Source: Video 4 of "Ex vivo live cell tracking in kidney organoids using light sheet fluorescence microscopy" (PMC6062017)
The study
The authors dissociate E13.5 mouse embryonic kidneys, let the cells re-aggregate into organoids cultured immersed in medium, and use light sheet microscopy to follow labelled cells inside living organoids over many hours.

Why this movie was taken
It is a cropped detail of a whole-organoid time series (S3 Video), probably the one the paper calls Experiment 1, though the caption does not say so. The organoid comes from Wt1-GFP knock-in reporter mice. It was cultured for about 24 h, pre-stained with PNA and embedded in an agarose-gelatine gel for imaging. Green: cells expressing GFP under the endogenous Wt1 promoter, which is active in metanephric and cap mesenchyme and in developing nephron structures. Red: rhodamine-labelled peanut agglutinin (PNA), marking basement membranes of ureteric bud and tubules. Green fluorescent beads were also dispersed in the gel. Single panel, maximum intensity projection, one frame every 30 min, printed clock 0.0 to 15.0 hr. Scale bar 20 µm.

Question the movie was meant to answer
How do individual Wt1-GFP cells behave over time, and where are they relative to the PNA-labelled structures?

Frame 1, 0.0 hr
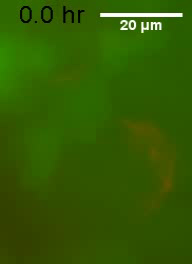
The organoid is rebuilding kidney tissue from scrambled embryonic cells. In the intact E13.5 kidney, ureteric bud tips signal to the surrounding cap mesenchyme, which either self-renews or undergoes mesenchymal-to-epithelial transition, forming renal vesicles and then nephrons. Wt1 is a transcription factor needed for mesenchyme survival and for that transition, and later rises in podocyte precursors. GFP here reports Wt1 promoter activity, at the cost of one Wt1 allele in such knock-ins, and because GFP is long-lived it follows expression changes slowly. PNA binds basement membrane sugars and so outlines epithelium. The movie asks whether Wt1-expressing cells move, divide or join these epithelia.

After about a day of culture, some epithelium has evidently already re-formed: PNA traces a curved basement membrane about 25 µm long, probably one side of a small tubule or bud, with only a short, faint stretch elsewhere. Wt1-GFP is weak and diffuse, strongest in a patch away from the arc, with dimmer patches between; single cells cannot be resolved. The hollow of the arc has little distinct GFP, which would fit a Wt1-low ureteric epithelium, but the arc is open and its identity uncertain. Projection flattens depth, so apparent neighbours may not touch.

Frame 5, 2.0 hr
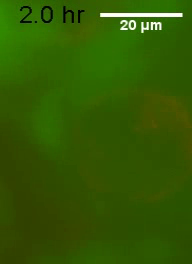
The epithelium now reads as a closed or nearly closed structure: PNA follows a faint, broken, roughly round outline about 27 µm high and at least as wide, so the earlier arc was one side of a tubule or bud profile rather than an isolated stretch. The other sides emerged gradually as the bright side grew fainter and more diffuse. PNA was applied before imaging, so this is less likely to be new basement membrane than tilting into view, stretching of already labelled membrane or redistribution of the lectin.

The second PNA stretch and the Wt1-GFP patches moved the same way as the ring, by roughly 6 to 9 µm. In the whole-organoid series, neighbouring epithelia also moved 4 to 10 µm in this direction while the beads in the gel moved under 3 µm. The organoid therefore probably turned or shifted within its gel, and most of the motion is not cell migration. Widening of the ring cannot be judged, because its far edge is cut off.

Wt1-GFP stays mostly outside the ring, supporting a Wt1-low epithelium bordered by mesenchyme. One patch beside it, about 7 by 14 µm, has become distinct enough to be a single cell, though probably through better focus rather than promoter activation. No division or entry into the epithelium is visible.

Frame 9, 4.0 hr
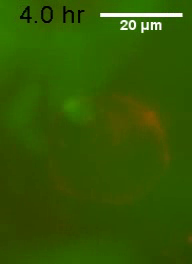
A Wt1-GFP cell has become distinct at the epithelium's edge. It was already a faint patch just inside the PNA outline by 2.5 hr and travelled with the ring, so the frames do not show it migrating in from the mesenchyme. Between 3.5 and 4.0 hr it brightened sharply, with a compact 4-5 µm spot on the PNA line and a dimmer tail toward the ring's interior. That is probably too fast for promoter activation followed by GFP build-up. The cell more likely came into focus, or rounded up before division or death; a small GFP-bright fragment passing over it is also possible. It is unlikely to be a gel bead, since the beads are about 13 µm wide, far brighter, and lie outside the organoid, about 100 µm or more away.

This weakens the earlier Wt1-low ureteric reading: if the cell truly lies in the wall, an early nephron epithelium fits better, but projection could place it above or below.

The ring is about 29 by 26 µm and shifted roughly 7 µm together with neighbouring epithelia, so the organoid moved as a whole. Its sharper PNA side suggests better focus or a turned wall. The elongated GFP patch beside it drifted along too, and no division is visible.

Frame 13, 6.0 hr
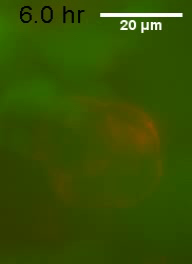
The surrounding mesenchyme seems to be rearranging around the epithelium rather than drifting with it. From 4.0 to 6.0 hr the elongated Wt1-GFP patch swung from steeply upright, through a compact shape, to lying across the epithelium's edge, while the PNA ring shifted only about 2 µm. One cell turning or changing shape would fit, but so would different blurred cells entering focus. On the far side, a PNA-bright speck that appeared at 3.5 hr moved several µm away from the ring by 5.0 hr; it is probably debris or a loose cell rather than part of the epithelium.

The bright Wt1-GFP spot was gone by 4.5 hr, too fast for GFP turnover, so its brightness was not a promoter response. It probably left focus or died; fast movement into the neighbouring patch cannot be excluded. Faint GFP persists near that wall, but the case for a Wt1-positive nephron epithelium is now weaker.

The ring looked roundest at 4.5-5.0 hr; by 6.0 hr its side near the GFP patch is irregular. PNA patches, until 4.0 hr mostly near the ring's bright side, now also lie near the centre of the outline. The wall is probably tilting or folding, though lectin uptake is possible. No division is visible.

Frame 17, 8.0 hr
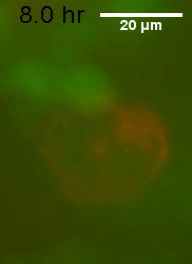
A Wt1-GFP cell, or a tight group, appears to shift from the epithelium's edge to its outer side, while the wall drops into a notch on that cell's flank. At 6.0-6.5 hr it was a faint patch just inside the PNA outline; by 7.0-7.5 hr it straddled the outline and brightened, and by 8.0 hr most of it lay outside, about 13 µm from the other GFP patch. That is roughly 7 µm relative to the wall in 1.5 h, up to half of it the wall receding. The pair probably did not arise by division, since each was already visible at 6.5 hr, although a GFP band joins them.

The cell may be leaving the wall, or crawling over it and pressing it in. Tilting of overlapping tissue could look the same, and the brightening probably reflects focus.

The PNA outline is now indented between this cell and the PNA-rich corner, slightly flattened (about 30 by 24 µm) and continuous on its formerly faint side. The persistent PNA-rich zone next to the notch is probably wall seen obliquely, favouring folding over lectin uptake. The wall directly under the cell still stands outward of the notch, so pressing by the cell is not clearly supported.

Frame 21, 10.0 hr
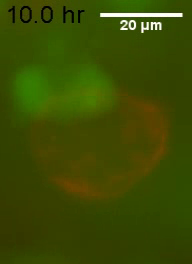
The Wt1-GFP cells now settle against the epithelium, and the notch beside them smooths out. The notch was still present at 9.0 hr, but the wall flattened by 9.5 hr and forms a shallow dome at 10.0 hr. Its thin PNA line, near the nearer GFP cell's inner margin at 8.0 hr, runs through that cell's patch by 9.5-10.0 hr. Since 8.5 hr both patches have moved about 2-5 µm toward the epithelium, partly through shared drift, while the wall beside them stayed nearly level. The farther patch lengthened, then sharpened to about 8 by 11 µm at the wall's shoulder.

This weakens my suggestion that the nearer cell was leaving the wall. Its overlap with the wall changes as expected of a cell on the outer surface while tissue tilts, although joining the wall remains possible. A dimmer GFP band along the wall now links the patches, perhaps a flattened third cell or blur. Both patches brighten while the diffuse GFP around them dims slightly, probably through focus, though slowly rising Wt1 promoter activity cannot be excluded.

PNA fades in the folded zone and strengthens on the opposite side, consistent with unfolding or turning. The patches remain about 13 µm apart, and no division is visible.

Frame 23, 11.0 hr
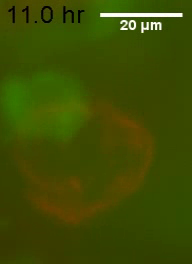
The epithelium and its attached Wt1-GFP cells move together, while the wall opposite those cells bulges outward. The sides of the PNA outline and the farther GFP patch shift about 4-5 µm in the same general direction, which is mostly tissue drift. The opposite wall moves about 6 µm, becoming blunt and pointed by 10.5 hr and more so by 11.0 hr. The profile deepens from roughly 25 to 28 µm with little change in width, so it is probably bending or turning rather than growing. The PNA-rich patch inside this bulge sharpens in place, again fitting folded or obliquely viewed wall.

The nearer GFP signal changes more: from a compact patch and band it becomes, by 11.0 hr, a rounded mass with a dimmer middle, extending about 8-9 µm to either side of the PNA line. Several cells draped over the curved wall would explain this, as would a newly focused layer. That overlap keeps joining the wall possible, but shows no crossing of the basement membrane. No division is visible.

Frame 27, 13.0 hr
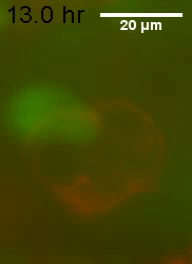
The epithelium holds its size while its Wt1-GFP neighbours resolve into two cells, or tight groups, on opposite sides of the PNA outline. The broad mass of 11.0-11.5 hr narrows by 12.0 hr to a brighter patch outside the wall's shoulder and a dimmer one just inside the PNA line, an arrangement that persists through 13.0 hr. Both patches travel roughly with the ring, by about 3-5 µm from 12.0 to 13.0 hr, and stay about 10-12 µm apart, so neither is clearly migrating relative to the other.

This revives the possibility that a Wt1-positive cell sits within the wall, as in an early nephron epithelium, and weakens my view that the overlap merely reflected tilting. In intact kidneys Wt1 becomes restricted to the proximal end of the nephron after epithelial transition (PMC4527280), so one Wt1-positive region in a mostly Wt1-low wall would not be surprising. However, both patches existed at 11.0 hr, so neither division nor basement membrane crossing is shown, and projection could still stack separate cells.

Opposite, a thin PNA spur about 5 µm long projects inward at 12.0 hr, then shortens and blurs, probably a crease seen edge-on before the wall tilts. A shallow notch beside the blunt tip by 12.5-13.0 hr also suggests bending rather than growth.

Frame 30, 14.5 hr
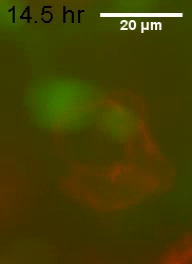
The epithelium folds more strongly and its projected outline narrows from about 34 to 29 µm, while its dimmer Wt1-GFP cell moves with the fold. The PNA spur lengthens again by 13.5 hr, and by 14.5 hr it meets faint PNA lines bounding a smaller rounded profile, about 17 µm across, within the original outline. The spur and inner cell shift roughly 8-10 µm from 13.0 hr. The outer cell and the near side of the ring shift about 7 µm the same way, but the far side only 2-3 µm. Much of the inner cell's travel is therefore shared with this side of the tissue; it separates from the outer cell mainly in the last half hour, from about 11-12 to 14-15 µm.

A PNA line follows the inner cell's outward face throughout, which strengthens the case that it belongs to the wall beneath the basement membrane, though depth remains unresolved.

The smaller profile may be an infolded wall, or a second tubule section sliding into view. Clefts form as renal vesicles become comma-shaped, but this movie cannot establish that stage. Meanwhile, the far wall straightens toward a blunt corner. The narrowing favours bending, turning or local compaction over growth. No division is visible.

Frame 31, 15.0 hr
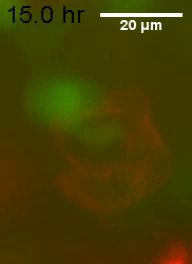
The dimmer Wt1-GFP cell shifts deeper into the epithelial profile, reversing its recent separation from the outer cell. It moves about 5 µm in half an hour, while the outer cell and the outline's near side move only about 1 µm, so drift alone does not explain it. The pair is again about 12 µm apart, and the inner patch is flatter and fainter.

A GFP-poor gap now separates the inner cell from the short remaining PNA line that ran along its outward face until 14.5 hr, which weakens the case for a cell fixed beneath the basement membrane. It could be shifting within the wall or entering the interior, but tilting of stacked layers, or a different cell coming into focus, fits as well.

The spur fades, yet faint PNA still divides the profile and the blunt corner rounds off, consistent with a fold turning or two overlapping tubule sections. Over 15 h the movie supports close, changing contact between Wt1-GFP cells and epithelium, but shows no clear division, membrane crossing or integration.

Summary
Dissociated embryonic kidney cells re-aggregate, and some rebuild epithelium on a PNA-binding basement membrane. In the intact kidney, Wt1-expressing mesenchyme either surrounds ureteric bud tips or becomes nephron epithelium. Here, an arc of basement membrane at 0.0 hr resolves by 2.0-4.0 hr into a roughly round epithelial profile about 29 by 26 µm. Wt1-GFP cells lie mostly along one side of it. A bright GFP spot at the wall at 4.0 hr is gone by 4.5 hr; it is not a bead, since the beads lie outside the organoid. From 7.0 to 9.0 hr the wall is notched on the flank of a GFP cell, then smooths into a shallow dome by 10.0 hr. By 12.0-13.0 hr the GFP signal forms a brighter patch outside the outline and a dimmer one just inside. PNA lines divide the profile by 14.5 hr, and at 15.0 hr the dimmer patch lies deeper within it. The profile flattens by 8.5 hr, recovers its projected area by 12.0 hr and narrows again from 13.5 hr, without sustained enlargement, so folding, turning or overlapping tubule sections explain it better than growth. Movement shared with neighbouring epithelia accounts for much of the displacement. That motion belongs mostly to the tissue, because the gel beads drift only slowly.

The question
The movie answers this partly. Wt1-GFP cells or tight groups stay near one PNA-outlined epithelium for hours and shift against it by several micrometres (7.0-8.0 and 14.5-15.0 hr), beyond shared drift. Their projected positions are outside the outline, across it (10.0 hr) and inside it (13.0 and 15.0 hr). The movie does not establish whether any cell crosses the basement membrane or joins the wall, because projection collapses depth and the blurred patches cannot be followed confidently as single cells. No division is visible, although 30-min intervals and blur could hide one. Sudden brightness changes probably reflect focus. Over 15 h, diffuse GFP falls by about a third across the whole organoid while PNA signal rises, so bleaching, loss of GFP and lectin accumulation cannot be separated. The GFP patches brighten from 6.0 to 10.0 hr against this trend, through focus or possibly Wt1 promoter activity.

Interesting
1. A notch forms beside a Wt1-GFP cell at 7.0-9.0 hr, then flattens by 9.5 hr. The cell may pull or press on the wall, or the epithelium may bend by itself. The notch lies on the cell's flank rather than under it, which argues against simple pressing. Confidence is low, since tilting could mimic all of these. Membrane-labelled 3D imaging with actomyosin inhibition would test this.

2. PNA lines partition the profile at 14.5-15.0 hr. This could be an infolding, perhaps an early nephron cleft, or a second tubule overlapping it. I am fairly confident of the partition but not of its cause. Optical sections, then staining for Jag1, Lhx1 and a ureteric marker such as Calbindin, would separate these.

3. GFP cells contact mainly one side of the epithelium. In the whole-organoid series, that side faces a larger PNA-lined epithelium encircled by Wt1-GFP. The GFP cells may therefore belong to the neighbour's mesenchyme, squeezed between the two, rather than being recruited by this profile; nephron precursors of this epithelium remain possible. In intact kidneys, nephron progenitors move within their niche and cells that have begun to commit can return to it (PMC6363379), so changing contact alone does not show integration. Confidence is low. Six2 and laminin staining, contact mapping across many organoids and sparse Six2 lineage labelling would help.

